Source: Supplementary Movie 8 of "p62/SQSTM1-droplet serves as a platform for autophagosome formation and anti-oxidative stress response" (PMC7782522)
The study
The authors examine p62 bodies, round cytoplasmic structures containing the autophagy adaptor p62, in cultured cells and mouse liver. They ask what physical properties these bodies have, how autophagy deals with them, and how they relate to Keap1, a p62-binding protein that controls the transcription factor Nrf2.

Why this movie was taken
It is a fluorescence recovery after photobleaching (FRAP) experiment on Keap1. Huh-1 cells (human hepatocellular carcinoma line) were transfected with GFP-Keap1 and, 24 h later, GFP-Keap1-labelled structures were bleached with a laser and filmed by confocal microscopy. The grey signal is GFP-Keap1 fluorescence. Single panel, high magnification; no drug treatment is stated for this movie. The printed clock runs from 0 to 20 min over 64 frames; scale bar 500 nm. The methods give a 3 s bleach for p62 bodies. It is not stated which frame marks the bleach, or whether the first frame precedes it.

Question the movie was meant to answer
How does the GFP-Keap1 signal of a labelled structure behave after photobleaching, and over what time?

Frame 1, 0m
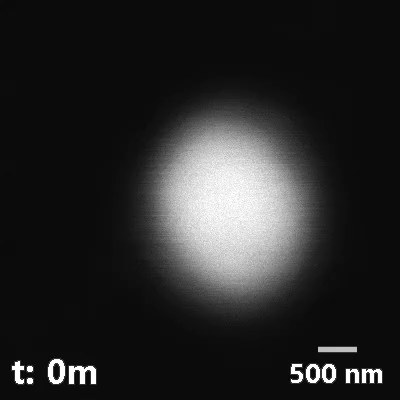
Keap1 has gathered into a single dense cytoplasmic body in this Huh-1 hepatocellular carcinoma cell, roughly 2 µm across and slightly elongated. GFP-Keap1 fills it without an obvious hollow core or dark patch, while the surrounding cytoplasm is almost black at this display setting, so Keap1 is far more concentrated inside than out. A free pool too dim to see could still surround it.

From other work, Keap1 is a dimeric adaptor for the Cul3 ubiquitin ligase that keeps Nrf2 levels low. p62 forms filaments through its PB1 domain, condenses with ubiquitinated cargo, and binds Keap1 through its Keap1-interacting region, more tightly when phosphorylated. Holding Keap1 in such bodies, or delivering it to autophagy, can release Nrf2 to switch on antioxidant genes. This structure is therefore probably a p62 body, although p62 is not labelled here and overexpressed Keap1 might cluster by itself.

Bleaching will destroy GFP fluorescence but should leave the protein in place, so any return of signal must come mainly from unbleached Keap1 moving in. Rapid return would mean Keap1 exchanges freely; little return would mean it is tightly held or that little free Keap1 is available. The uniformly bright body shows no bleached zone, so this frame most likely precedes the bleach.

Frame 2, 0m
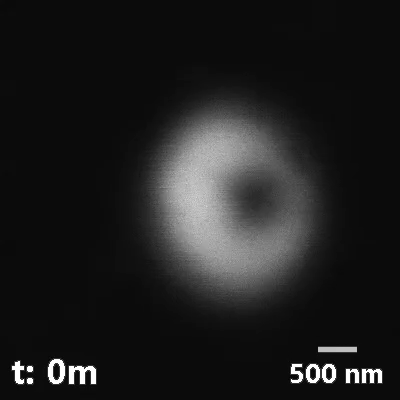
The laser has now destroyed GFP fluorescence in one part of the Keap1 body, which confirms that the first frame preceded the bleach. A dark spot about 0.8 µm wide lies off-centre and keeps less than a fifth of its earlier signal at its core, while the body keeps its size and outline, so the Keap1 protein is probably still there, only no longer fluorescent.

The still-distinct spot means bleached and unbleached Keap1 had not fully mixed across the body before this image was taken. A freely mixing liquid this small would usually even out within seconds, so Keap1 is probably held by multivalent contacts, perhaps with p62. The rest of the body has also dimmed, most strongly on the side nearest the spot and by about a fifth on the far side, so the body as a whole has lost about a third of its signal. Stray laser light is the likely cause, though a mobile Keap1 fraction carrying bleached molecules outward could contribute.

Because bright Keap1 remains around the spot, refilling can come from within the body as well as from the cytoplasm: internal mixing would drain the bright region, whereas cytoplasmic supply would raise the total signal.

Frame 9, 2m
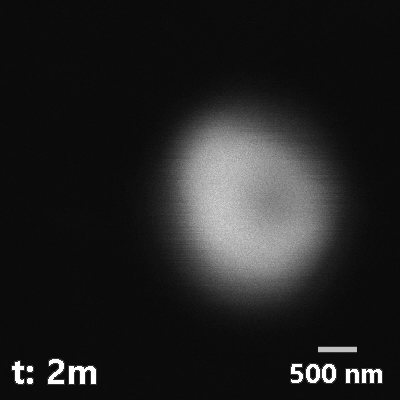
Unbleached Keap1 is moving into the bleached zone, so most Keap1 in this body is mobile rather than locked in a solid aggregate. GFP-Keap1 signal returns quickly at first, with the spot losing about half its contrast within little more than a minute. It then returns more slowly, leaving a blurred dip about 30% dimmer than the far side at 2 min.

This is far slower than free diffusion of a protein across a spot this small, which would take well under a second. Keap1 therefore probably binds, releases and rebinds, perhaps to p62, which refines the earlier idea of it being "held": the contacts are transient.

The dimmed side beside the spot brightens too, the brightest side shows no loss, and the body's total signal rises by about 15%. That argues against internal mixing within this plane as the only source; cytoplasmic Keap1, or Keap1 from above and below the focal plane, probably contributes. A focus change, or GFP molecules recovering from a temporary dark state, could add to the rise. The body keeps its rounded form while its contents exchange.

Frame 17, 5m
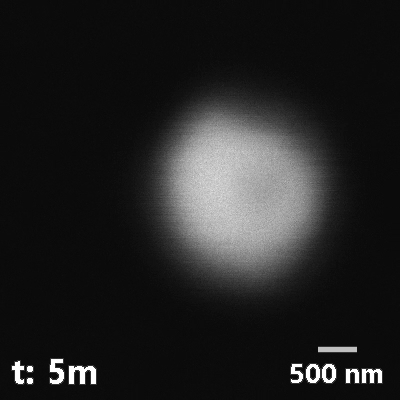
Unbleached Keap1 keeps replacing bleached molecules, but slowly. The remaining dip fades gradually over these three minutes to a faint, diffuse patch, whereas the first half of the contrast was lost in about a minute. The late phase probably reflects Keap1 that stays bound longer, or the slow evening-out of a shallower, wider gradient; the frames cannot separate these.

The half of the body around the bleach site is still dimmer than the opposite half, so Keap1 has not fully mixed across the 2 µm body even after minutes. Yet the brighter half does not drain and, if anything, brightens slightly. This again favours some supply from the cytoplasm or from Keap1 above and below the plane, although a small focus change could also raise the signal.

The body drifts and its outline shifts modestly, with one side flattening beside a blunt corner. That could be a soft body deforming or simply turning, so it is weak evidence for fluidity.

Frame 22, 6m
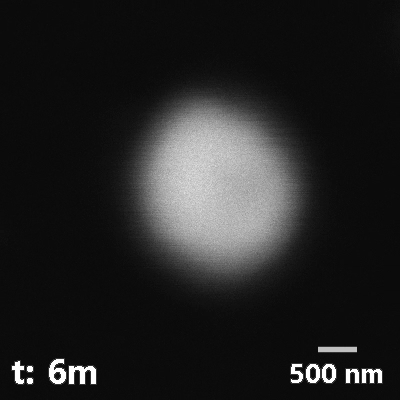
Keap1 exchange has nearly reached its slow tail: the dip at the bleach site fades only a little over this minute, and the half of the body around it stays slightly dimmer than the opposite half. Most of the visible recovery therefore came earlier. Bleached Keap1 still lingering here is probably leaving or mixing slowly through repeated rebinding, but a small, tightly held fraction would look the same this early. A plateau in later frames would favour the held fraction.

The whole body moves by roughly 0.3 µm, and the faint dip travels with it, keeping its place relative to the blunt corner. The body is thus carried as one unit, probably by cytoplasmic movement or slight cell shifting, with no sign of internal stirring or marked in-plane turning. Its flattened side becomes a little smoother, consistent with a soft body, though tilting or a focus change could produce the same effect.

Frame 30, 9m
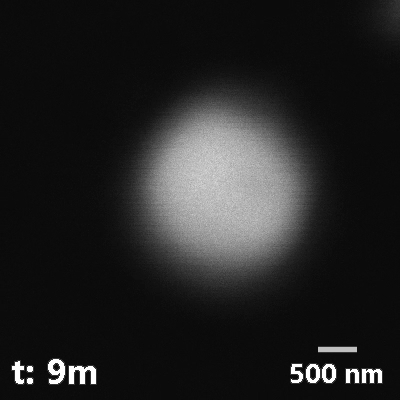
Keap1 continues to even out across the body: over these three minutes the dip at the bleach site fades until it can barely be told from the noise, and the two halves are now nearly equal in brightness. This time the evening-out comes mainly from the other side. GFP-Keap1 at the bleach site has stopped gaining, at about three quarters of its level before the bleach, while the formerly brighter half dims by about 6%.

That is what internal mixing would do, as bright Keap1 leaves the bright half and bleached Keap1 spreads into it, and it makes a large, tightly held Keap1 fraction at the bleach site look less likely. Yet the body's total signal, which stopped rising at about 7 min, has slipped by 2-3%, so bleaching by imaging or focus drift may account for part of the dimming, with slow refilling at the site offsetting it there.

The body looks rounder, but its edge has also become more diffuse, so a focus change or tilt may explain this better than relaxation of a liquid surface. A second, dim GFP-Keap1 structure slips in and out at the edge of the field as the body shifts, suggesting that both are carried together by local cytoplasmic or whole-cell movement. They do not touch.

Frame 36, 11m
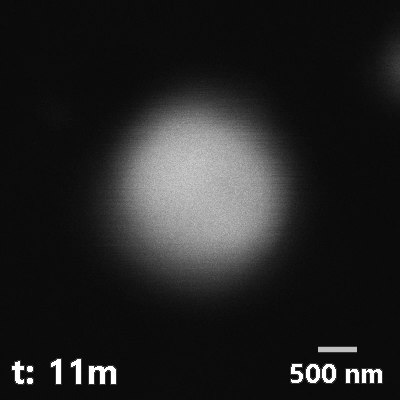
Keap1 redistribution has slowed to the point that these two minutes show no clear further recovery. A very faint dip remains near the bleach site and the opposite half stays marginally brighter, both close to the noise. Most of the Keap1 at the site has therefore exchanged. The residue could be the last of a slow gradient or a small, tightly held fraction, and two minutes is too short to call it a plateau. The body as a whole may be slightly dimmer, so there is no sign of continued net Keap1 supply from the cytoplasm, though imaging bleaching or focus drift could hide a small one.

The body moves about 0.3 µm sideways and keeps its size and rounded form. The dim neighbouring structure shifts about 0.6 µm in a different direction, so my earlier suggestion that the two are carried together looks too simple. They probably move partly independently in the cytoplasm, or the region between them turns or deforms. They remain separate.

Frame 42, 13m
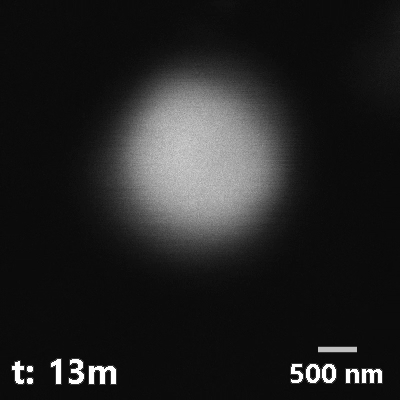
Keap1 distribution inside the body has changed little over these two minutes. The half away from the bleach site is still marginally brighter, and no distinct dip can be told from the noise. Together with the previous interval, this begins to look like a plateau: most Keap1 at the bleach site has exchanged, and any tightly held fraction there must be small. The body's overall brightness holds roughly steady, so there is no clear sign of net Keap1 gain or loss, although supply could be balanced by imaging bleaching.

The body stays rounded and about the same size while moving roughly 0.4 µm, mostly in the second half of the interval. Around the time this movement begins, the neighbouring GFP-Keap1 structure fades to a broad, weak glow. It probably leaves the focal plane rather than dissolving, since its signal spreads as it dims. Small height changes therefore limit how finely the late recovery can be read.

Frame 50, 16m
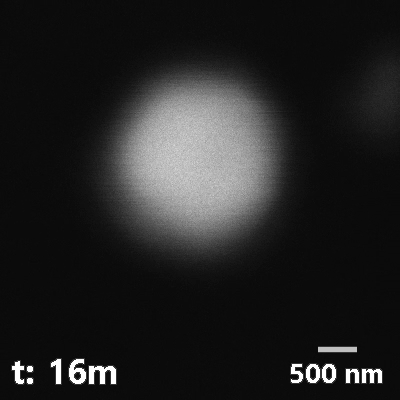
Keap1 inside the body now appears close to evenly mixed. Over these three minutes GFP-Keap1 shows no returning dip. The half away from the bleach site stays about 5% brighter, steadily rather than as random noise, but the body shows differences of that size in other directions too, so its shape or tilt could explain it. With little clear change since about 11 min, the plateau reading is stronger: most Keap1 at the site seems exchangeable, and any tightly held fraction there is probably no more than about a tenth. Individual molecules are probably still binding and releasing, but once bleached and unbleached Keap1 are mixed, that turnover no longer shows. The body keeps its brightness, size and rounded form, so there is no sign of net Keap1 loss, dissolution or autophagic removal.

The neighbouring GFP-Keap1 structure becomes clearer again from about 14 min, still dim, and shifts by several hundred nanometres while the main body moves less. Its return supports the earlier view that it had left the focal plane or field rather than dissolved. The two remain separate, so fusion is untested.

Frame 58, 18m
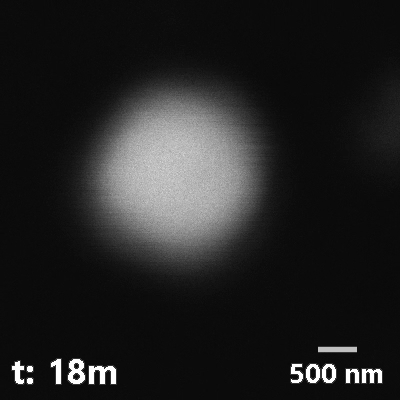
Keap1 inside the body shows no further redistribution over these two minutes. GFP-Keap1 stays close to even across it, with no dip re-emerging at the bleach site, and the body keeps its brightness, size and rounded form. This extends the plateau that began around 11 min and again leaves little room for a tightly held Keap1 fraction. Because the mixed body looks the same whether or not its molecules are moving, these frames cannot show how fast Keap1 is still binding and releasing. Steady brightness also gives no sign of net Keap1 loss or autophagic removal, though slow turnover over hours would not be seen here.

The body moves about 0.3 µm, partly in one abrupt sideways step near the start that the dim neighbouring GFP-Keap1 structure does not follow. Along the other direction the two drift the same way, with a brief partial reversal that both appear to share. Whole-cell, cytoplasmic or stage movement may therefore carry them together in part, with some independent movement of the body on top, although the neighbour is cut off by the field edge and its position is uncertain. They remain separate.

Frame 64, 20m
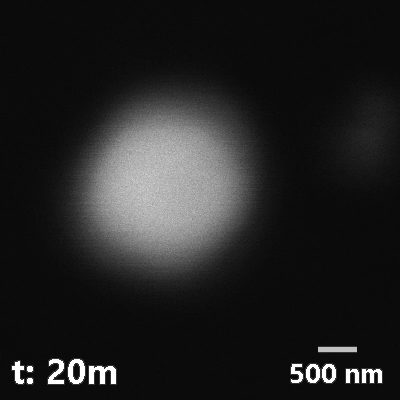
Keap1 remains close to evenly distributed through the body to the end of the movie, so these two minutes add no visible recovery. GFP-Keap1 shows no distinct dip; a marginally brighter side lies within what slight tilt or the body's shape could produce, and the softer edge suggests a small focus change.

Over the 20 minutes, the bleached zone lost about half its contrast in little more than a minute, then approached its surroundings by about 9-11 min. Most Keap1 there is therefore mobile, probably slowed by repeated binding to a partner such as p62. This fits a viscous, liquid-like or gel-like condensate better than a rigid aggregate. Two phases suggest two routes. For the first 7 min the whole body brightened, regaining about half of the signal the bleach removed, as expected if unbleached Keap1 also entered from outside the plane or from the cytoplasm; after that the brighter half dimmed toward the bleached half, as expected of internal mixing. Their shares remain unresolved, because focus and imaging bleaching also affect the total.

The body drifts about 0.2 µm overall, with a small late reversal, and the dim neighbour moves farther into view in a similar direction. They stay separate, with no fusion or autophagic removal seen.

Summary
Keap1, the adaptor that marks Nrf2 for degradation, is concentrated in one rounded body about 2 µm across. It is probably a p62 body, but p62 is not labelled. The laser bleached a spot about 0.8 µm wide within the first minute on the clock and also dimmed the rest, so the body lost about a third of its signal. Unbleached GFP-Keap1 then moved in: the spot lost about half its contrast in little more than a minute, was about 30% below the far side at 2 min, was faint at 5 min and was barely detectable by 9-11 min. After that, Keap1 stayed nearly even to 20 min. Such slow mixing suggests Keap1 repeatedly binds and releases its partners, as in a viscous or gel-like condensate. For the first 7 min the whole body brightened, regaining about half of the signal lost, which suggests supply from outside the imaged plane or from the cytoplasm. Then the site stopped gaining and the brighter half dimmed toward it, which suggests internal mixing. The body drifted and became somewhat rounder, with no fusion or autophagic removal seen.

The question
The movie answers this partly. The bleached zone clearly recovers relative to the rest of the body: about half its contrast is gone in little more than a minute, and almost all by 9-11 min. In absolute terms the core of the spot rises from about 18% of its earlier signal to about 74% by 6 min, then stays flat. The uniform 0 min frame, the later 0 min frame with the dark spot, and the 2, 5 and 9 min frames show this; 16 and 20 min show the plateau. Absolute recovery is incomplete, since the 20 min body has about 77% of its first total signal. The movie cannot give a corrected mobile fraction without an unbleached reference and focus control, nor separate internal mixing from cytoplasmic exchange. It shows one body, so variation is unknown.

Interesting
1. The body's total signal rises from about 67% to 84% of its first value by 7 min, then slips. Mixing within the plane alone cannot raise the total, so Keap1 may also enter from the cytoplasm. Other GFP-Keap1-expressing Huh-1 cells in this study show a diffuse cytoplasmic pool, and entry of Keap1 into p62 bodies has been measured by bleaching whole bodies (PMC10350833). I am sure of the rise but less sure of the cause, because Keap1 from outside the plane, focus or GFP leaving a dark state could contribute. Bleaching whole bodies and half bodies, with three-dimensional imaging and an unbleached body as reference, would test it.

2. Mixing takes minutes across less than a micrometre, far slower than free diffusion. Binding to p62 could set this pace. The slowness is clear; the partner is a guess here. In other work, Keap1 mixed inside p62 bodies with a half-time of about 3.3 min when p62 could not be phosphorylated at Ser349, and about 8.5 min with a phosphorylation-mimicking p62 that retains Keap1 more strongly (PMC10350833). That fits binding as the brake, although bodies and bleach sizes differ. FRAP of Keap1 in p62-deficient cells, and dual-colour FRAP of both proteins in one body, would test it here.

3. The outline changes from elongated (length about 1.2 times width), through a flattened side at 3-5 min, to nearly round from 9 min on. This might be surface-tension relaxation, but tilt or defocus could mimic it, so confidence is low. Fast three-dimensional imaging of shape, and of fusing bodies, would tell.

